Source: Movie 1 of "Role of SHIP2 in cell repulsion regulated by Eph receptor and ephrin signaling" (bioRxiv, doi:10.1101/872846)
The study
The authors use two human HEK293 cell lines, one stably overexpressing the receptor EphB2 and the other its membrane-bound ligand ephrinB1. They mix the lines in culture and test, using siRNA knockdown, whether the phosphoinositide phosphatase SHIP2 takes part in how the cells respond to Eph-ephrin signalling.

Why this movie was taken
It is the reference condition, without SHIP2 knockdown, for comparison with movies in which SHIP2 is knocked down in one line. It is a high-power view of a low-density mixed culture, in a single panel. Living cells are filled with cell tracker dyes: EphB2 cells are green (CMFDA) and ephrinB1 cells magenta (CMRA, originally red, recoloured). The dyes show which line a cell belongs to and its outline; they do not report signalling. The methods give one image every 3 min; the file has 11 frames. No clock, labels or scale bar are visible in the frames supplied.

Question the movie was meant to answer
How do the shape and movement of EphB2 cells and ephrinB1 cells compare before, during and after they touch a cell of the other type?

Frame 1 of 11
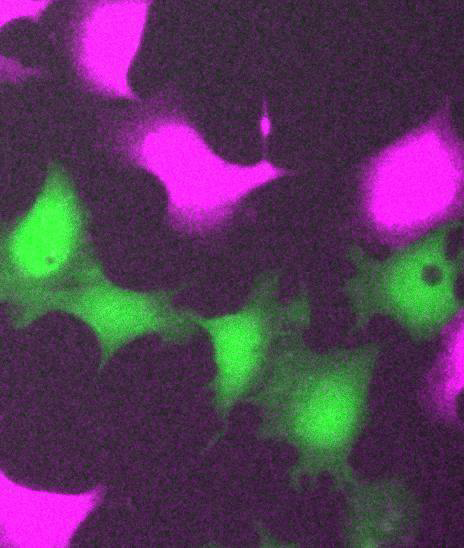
Two lines of HEK293 cells share this sparse culture: one carries the receptor EphB2, the other its membrane-bound ligand ephrinB1. Because the ligand is anchored, signalling requires cell contact. In other work on these lines, heterotypic contact makes processes collapse locally and sends one or both cells away, through forward signalling in EphB2 cells and reverse signalling in ephrinB1 cells; like cells also repel, more weakly (PMC5550979, PMC6546932). SHIP2, which converts PI(3,4,5)P3 to PI(3,4)P2, could tune protrusion or adhesion in either partner; here it is intact, giving the baseline for each line's response.

At the start, most cells are spread and attached. EphB2 cells form a loose chain, joined or overlapping through thin, dye-poor lamellae, some with spiky margins. Open substrate still separates the central ephrinB1 cell from them, although its far margin meets another ephrinB1 cell, so it shows behaviour before heterotypic contact, not before any contact. It has a thick body, faint thin margins on two sides, one facing the EphB2 chain, and a tapered end with a beaded thread, probably a retraction fibre. Two other ephrinB1 cells already abut, or nearly abut, a vacuolated EphB2 cell on opposite sides, so those pairs may be signalling. The cytoplasmic dyes cannot show this, and one frame cannot establish direction of movement.

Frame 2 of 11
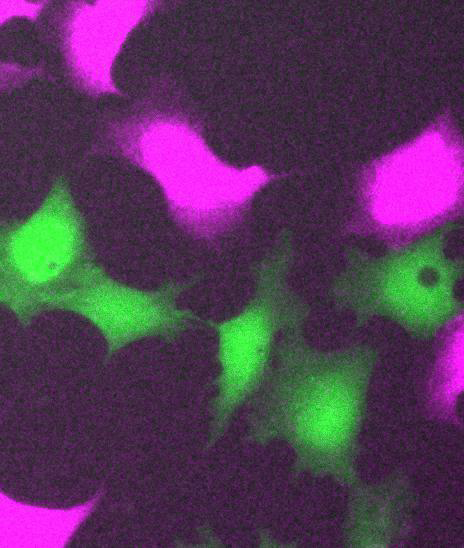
Before contact, both lines are remodelling their edges, and the gap between them is narrowing from both sides. Over about 3 min, the EphB2 cell in the middle of the chain has pushed a thin, dye-poor protrusion toward the central ephrinB1 cell, probably by Rac/Arp2/3-driven actin assembly. That ephrinB1 cell has shortened its tapered end into a blunt knob, and the beaded thread is gone. This supports the retraction-fibre reading and suggests local detachment with actomyosin contraction. Meanwhile its faint margin facing the EphB2 chain has spread slightly. Open substrate still separates the two, so these changes need no Eph-ephrin contact.

Between two EphB2 neighbours, the overlapping lamella has thinned to a strand, so like cells also loosen their contacts. The vacuolated EphB2 cell, still against or very near its ephrinB1 neighbour, shows no collapse and even broadens its free margin. If it is signalling, any response is local or slow.

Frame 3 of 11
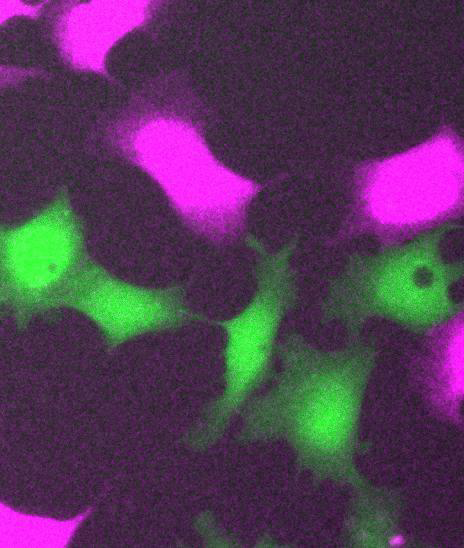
The first heterotypic encounter is now imminent or just beginning, and neither partner shows repulsion yet. The EphB2 cell in the middle of the chain has split its leading protrusion into two thin tips. One reaches the edge of the central ephrinB1 cell's faint margin, which has itself advanced. Contact may already exist through membrane too thin to hold visible dye, but any ligand-bound EphB2 cluster would be small and only minutes old.

Both cells remain multipolar. The EphB2 cell widens its opposite, formerly pointed end into a blunt lamella, and the ephrinB1 cell spreads a faint sheet on its far side, so neither is yet committed to one direction. The ephrinB1 cell has absorbed its knob, consistent with continued cortical contraction, and a fine thread still trails from that tip.

The vacuolated EphB2 cell keeps extending its free margin beside its ephrinB1 neighbours, so proximity alone has not triggered whole-cell collapse.

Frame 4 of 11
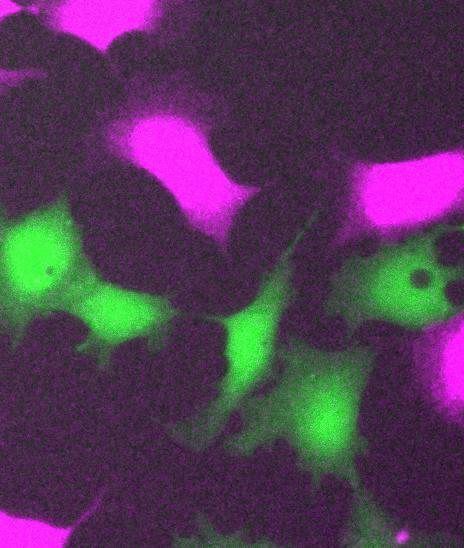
The EphB2 cell in the middle of the chain has withdrawn the tip nearest the central ephrinB1 cell and put its growth into the other one. That branch is now a long, thin process passing the ephrinB1 cell and heading into the space beside the next one, the upper ephrinB1 neighbour of the vacuolated cell. The central ephrinB1 cell's facing margin has also narrowed to a point. In 3 min the two go from nearly touching to a gap of about two-fifths of the ephrinB1 cell's diameter. Paired local withdrawal is what a brief contact could produce, probably through EphB2 forward signalling that lowers Rac activity and raises RhoA-driven contraction, with reverse signalling in its partner. Ordinary competition between protrusions fits too, since no binding is visible.

Two ephrinB1 cells with no visible EphB2 contact also pull back edges, one leaving a thin thread, so retraction alone is not evidence of signalling. The EphB2 cell's body stays put and its far lamella spreads further: any response so far is the local collapse of one tip, without rounding of the cell. The vacuolated EphB2 cell remains spread between its ephrinB1 neighbours.

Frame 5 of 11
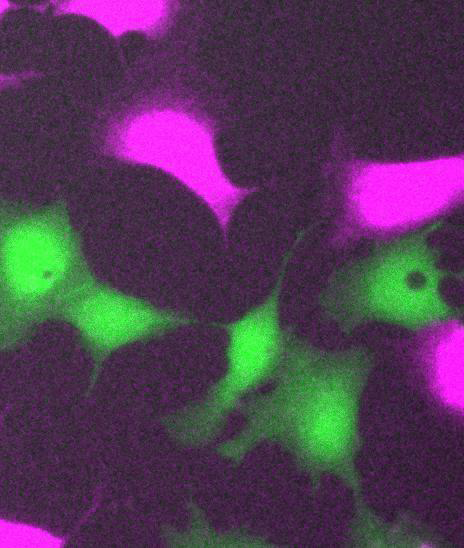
The middle EphB2 cell is now emptying its long process rather than extending it. Cytoplasm has drained back into a shorter body, leaving a thin, bent thread. Its tip lies near the faint margin of the vacuolated cell's upper ephrinB1 neighbour, and is now well clear of the central one. A shaft that thins before its tip retreats far suggests contraction against a remaining adhesion. EphB2 forward signalling could drive this, either following the earlier encounter or from a new contact with the upper ephrinB1 cell, but neither contact is resolved, and an overextended process could also simply retract. The opposite lamella persists and spreads slightly, so the cell is becoming biased away from ephrinB1 cells without rounding up.

The central ephrinB1 cell responds more: its EphB2-facing side draws in between the body and a sharp tip, its far-side sheet advances, and its body begins to shift away. A concave face at the site of contact is typical of repulsion in these lines (PMC6546932), so reverse signalling is a good candidate; intrinsic repolarisation remains possible.

The vacuolated EphB2 cell has shortened its thin edge along its upper ephrinB1 neighbour, yet stays spread. The strand between EphB2 neighbours persists.

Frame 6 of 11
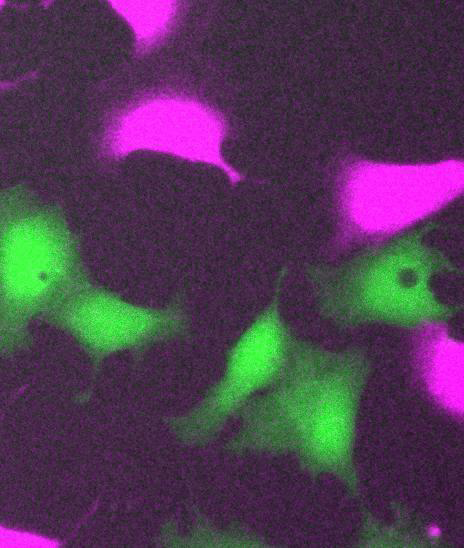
Both partners of the suspected encounter now complete their withdrawal, and a wide gap separates them. The middle EphB2 cell has lost its long thread and keeps only a short spike: the tip adhesion has probably let go, so tension could pull the process in. The central ephrinB1 cell has taken its tapered end into the body, leaving a small knobbed stalk and a faint thread, while its far edge advances. Its body is clearly moving away, by about a fifth of a cell diameter in 3 min, as a detached rear allows. The EphB2 cell moves less than half as far, mostly shortening and starting to turn, with its opposite lamella hardly advancing.

Mutual separation with movement away fits contact repulsion. The central ephrinB1 cell could also be migrating independently, and it heads toward an ephrinB1 neighbour that is extending toward it; their faint margins may already meet.

The strand between EphB2 neighbours has parted, and the freed neighbour spreads a small fan there, so homotypic links break too. The vacuolated EphB2 cell extends its free margin despite flanking ephrinB1 cells, which still argues against obligatory whole-cell collapse.

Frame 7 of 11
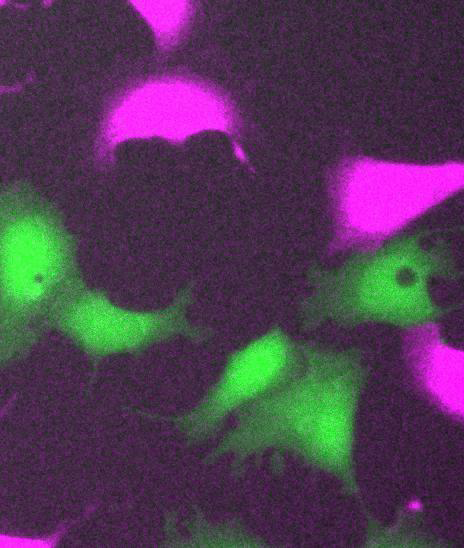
The repelled-looking pair now moves apart on both sides. The central ephrinB1 cell advances as a crescent, with a broad convex front facing away from the EphB2 cells and a scalloped, concave rear. The knobbed stalk has thinned to a beaded thread as the body moves on, as expected if the rear contracts between residual adhesions while actin pushes the front. Its far sheet was already spreading at the time of the suspected contact and rear retraction followed, so the encounter, perhaps through reverse ephrinB1 signalling, may have settled a polarity that was already possible rather than created it. Intrinsic migration would look similar.

The middle EphB2 cell has absorbed its spike into a blunt end, and its body makes a clear step away, about half as far as its ephrinB1 partner moves, while its long axis turns. From its opposite end, a thin process reaches beyond the former lamella edge, which has narrowed. EphB2 cells in this assay typically speed up for some minutes after heterotypic contact (PMC5550979), and this step fits that.

The freed EphB2 neighbour splits its fan into two prongs, and the vacuolated EphB2 cell still spreads its free margin, so protrusion is not suppressed across the EphB2 line.

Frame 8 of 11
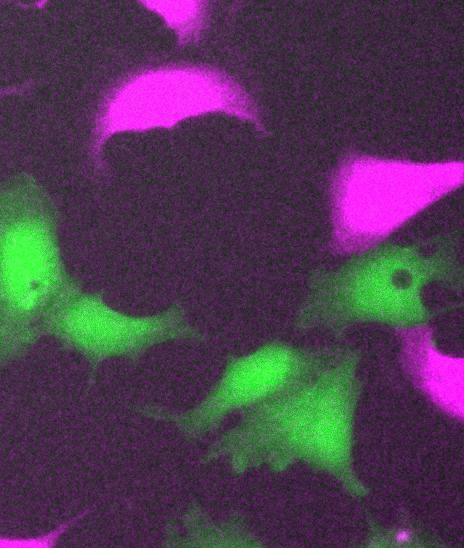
Both partners keep separating. The central ephrinB1 cell's front and rear advance by similar distances, so the whole body is translocating, not just spreading, though more slowly than before. One rear corner has pulled in its beaded thread and become a thin wing, while the other still trails a faint margin, so detachment is uneven. Polarity is therefore holding without visible EphB2 contact, probably through sustained front Rac and rear myosin activity; a brief signal or intrinsic migration could have set it up. Its ephrinB1 neighbour's tip has shifted sideways and borders the faint front margin, without a resolved contact.

The middle EphB2 cell draws its blunt, formerly ephrinB1-facing end further in, and its body moves away again, about two-thirds as far as its partner. It continues to turn, now lying across its former direction of extension and along its triangular EphB2 neighbour. Its opposite process thickens at the base without reaching farther, so contraction of the contact-facing end probably contributes more to this shift than new protrusion.

The freed EphB2 neighbour shortens the prong pointing into open space but keeps the one facing the middle EphB2 cell. Since no ephrinB1 cell touches that prong, competition between protrusions alone can produce withdrawal, which limits what the earlier retraction proves.

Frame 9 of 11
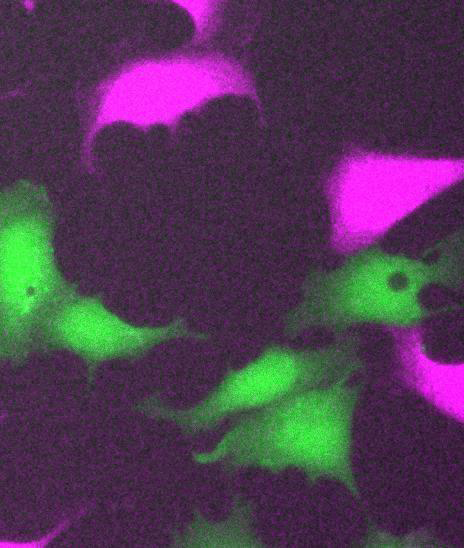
The central ephrinB1 cell continues to migrate away from the EphB2 cells, but its rear now retracts unevenly. The nearly smooth rear edge breaks into several concave arcs separated by small points, and one corner draws into a long, thin tail. Arcs of this kind form where membrane under contractile tension spans residual adhesions. The front advances modestly and now meets the tip of its ephrinB1 neighbour; the dye joins at that point, though no junction can be resolved.

The strongest retraction among EphB2 cells is in the triangular neighbour of the middle cell. Its ragged free lamella draws into a curled finger and its lower margin becomes scalloped, with no ephrinB1 cell visible at that edge. Such contraction is therefore not specific to heterotypic contact here; weak homotypic repulsion between EphB2 cells, known in this assay (PMC5550979), is one possible cause.

The middle EphB2 cell broadens the process pointing away from the encounter and its body shifts a little further. The vacuolated EphB2 cell extends its free margin again, but the broad face of its upper ephrinB1 neighbour is pulling back to a corner: the width of that cell lying against it falls by about a third in 3 min. At this longer-lasting heterotypic contact it is the ephrinB1 cell whose edge visibly withdraws.

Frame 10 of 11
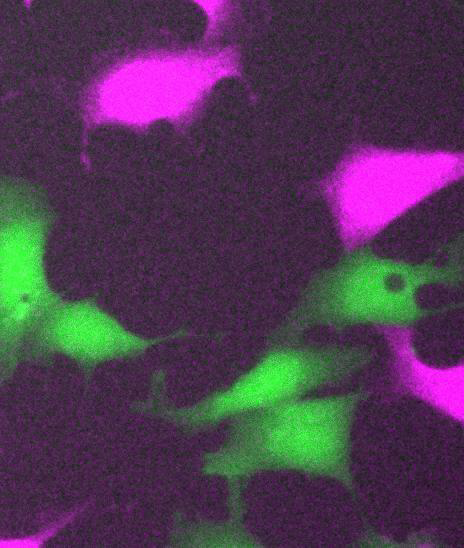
The central ephrinB1 cell is finishing its tail withdrawal and compacting, with little further travel. Its crescent has drawn into a rounder body, the long rear tail has thinned to a thread ending in a bead near its old position, and the other wing has shortened, leaving faint remnants. Cytoplasm probably drains forward under cortical tension while distal adhesions hold. Its front corner is now joined by dye to its ephrinB1 neighbour, which may limit advance, though no junction is resolved.

EphB2 cells still protrude and meet one another. The triangular cell has replaced its curled finger with a broader lamella and appears joined by a strand to the EphB2 cell below, so its earlier retraction was reversible. The middle cell forks its far process, while the vacuolated cell's free margin reaches it. Against its upper ephrinB1 neighbour, the vacuolated cell remains spread, while that neighbour's touching corner narrows again, by nearly a third. The continued narrowing suggests slow local disengagement, perhaps through reverse signalling in the ephrinB1 cell, rather than stable adhesion.

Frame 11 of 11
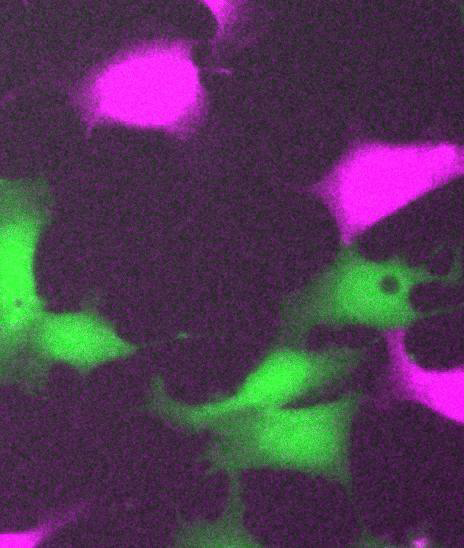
The central ephrinB1 cell completes its tail withdrawal and loses its crescent shape: both wings have drawn into a compact body, leaving a short stub and a detached-looking thread, and the scalloped rear has smoothed. Residual adhesions have probably released, letting cortical tension round the cell. A faint new margin on the former rear suggests its polarity is relaxing. It has also parted from its ephrinB1 neighbour, so that homotypic contact was brief; ephrinB1 cells are known to repel each other weakly (PMC5550979), though plain detachment would look the same.

The freed EphB2 cell likewise empties its prong into a beaded thread without touching ephrinB1 cells. The middle EphB2 cell's fork shrinks to mainly one curved branch, and its body now lies pressed along the triangular EphB2 cell. The vacuolated cell remains spread, while both its ephrinB1 neighbours narrow sharply where they meet it, the upper one to a point.

In this baseline movie, then, both partners of the suspected encounter collapsed their facing processes and moved apart, the ephrinB1 cell about twice as far as the EphB2 cell. That pattern fits mutual repulsion, but one unresolved contact cannot establish that Eph-ephrin signalling caused it.

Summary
EphB2 and membrane-anchored ephrinB1 signal only where cells touch; in other work on these lines, contact collapses processes locally and drives cells apart (PMC5550979, PMC6546932). At 0 min, EphB2 cells form a loose, multipolar chain, separated by open substrate from a central ephrinB1 cell. By 6 min, a thin EphB2 protrusion reaches that cell's faint margin. At 9 min, both edges nearest each other have withdrawn, although the EphB2 cell extends another branch toward a second ephrinB1 cell. By 15 min, that branch is a short spike and a wide gap separates the cells.

The ephrinB1 cell then migrates away with a broad front and, by 18 min, a scalloped rear, meets an ephrinB1 neighbour at 24–27 min, and rounds up and parts from it by 30 min. Its EphB2 partner turns and also moves away, about half as far, ending pressed along an EphB2 neighbour. The vacuolated EphB2 cell stays spread and advances toward other EphB2 cells, while the ephrinB1 cells abutting it narrow their contacts.

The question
Before heterotypic contact (frames 1–2), both lines are multipolar and remodel their edges with little net travel. During suspected contact (frames 3–5), the facing processes of both collapse locally without whole-cell rounding; no junction is resolved. Afterwards (frames 6–11), both move apart: from frame 4, the ephrinB1 cell travels about four-fifths of its diameter, and the EphB2 cell about half that distance. The authors' caption likewise describes repulsion of both lines. The larger ephrinB1 movement here should not be generalised, since in this assay EphB2 cells are on average displaced further (PMC5550979). At the longer-lasting contact, the EphB2 cell stays spread while its ephrinB1 neighbours withdraw. One uncertain encounter, no signalling reporter and similar retractions without visible heterotypic contact leave cause unproven. The knockdown movies sharpen the comparison: EphB2 cells lacking SHIP2 barely move while their ephrinB1 partners leave (Movie 2), and the reverse holds when ephrinB1 cells lack it (Movie 3).

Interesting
1. The upper ephrinB1 neighbour's contact with the vacuolated EphB2 cell shrinks to roughly a quarter of its width between frames 7 and 11, and the lower one narrows too. They may retract except at retained adhesions, perhaps through reverse signalling. The shape change is clear, the cause uncertain. Test with membrane and phospho-ephrinB imaging, and signalling-deficient ephrinB1.

2. The central ephrinB1 cell's far sheet spreads by frame 3, before its EphB2-facing side retracts (frames 4–6). Contact may therefore choose the rear of a cell that already has a possible front. Confidence is moderate. Image Rac and RhoA activity with a membrane marker, and compare ephrinB1 cells that never meet EphB2 cells; ROCK inhibition would test whether the scalloped rear needs contraction.

3. EphB2 cells end closer together (the vacuolated cell reaches the middle one, which lies along the triangular one), whereas the ephrinB1 pair parts. This resembles the EphB2 clusters surrounded by ephrinB1 cells that such mixtures form (PMC5550979), but the freed EphB2 neighbour drifts off, so confidence is low. Test by tracking many homotypic contacts, with and without N-cadherin.

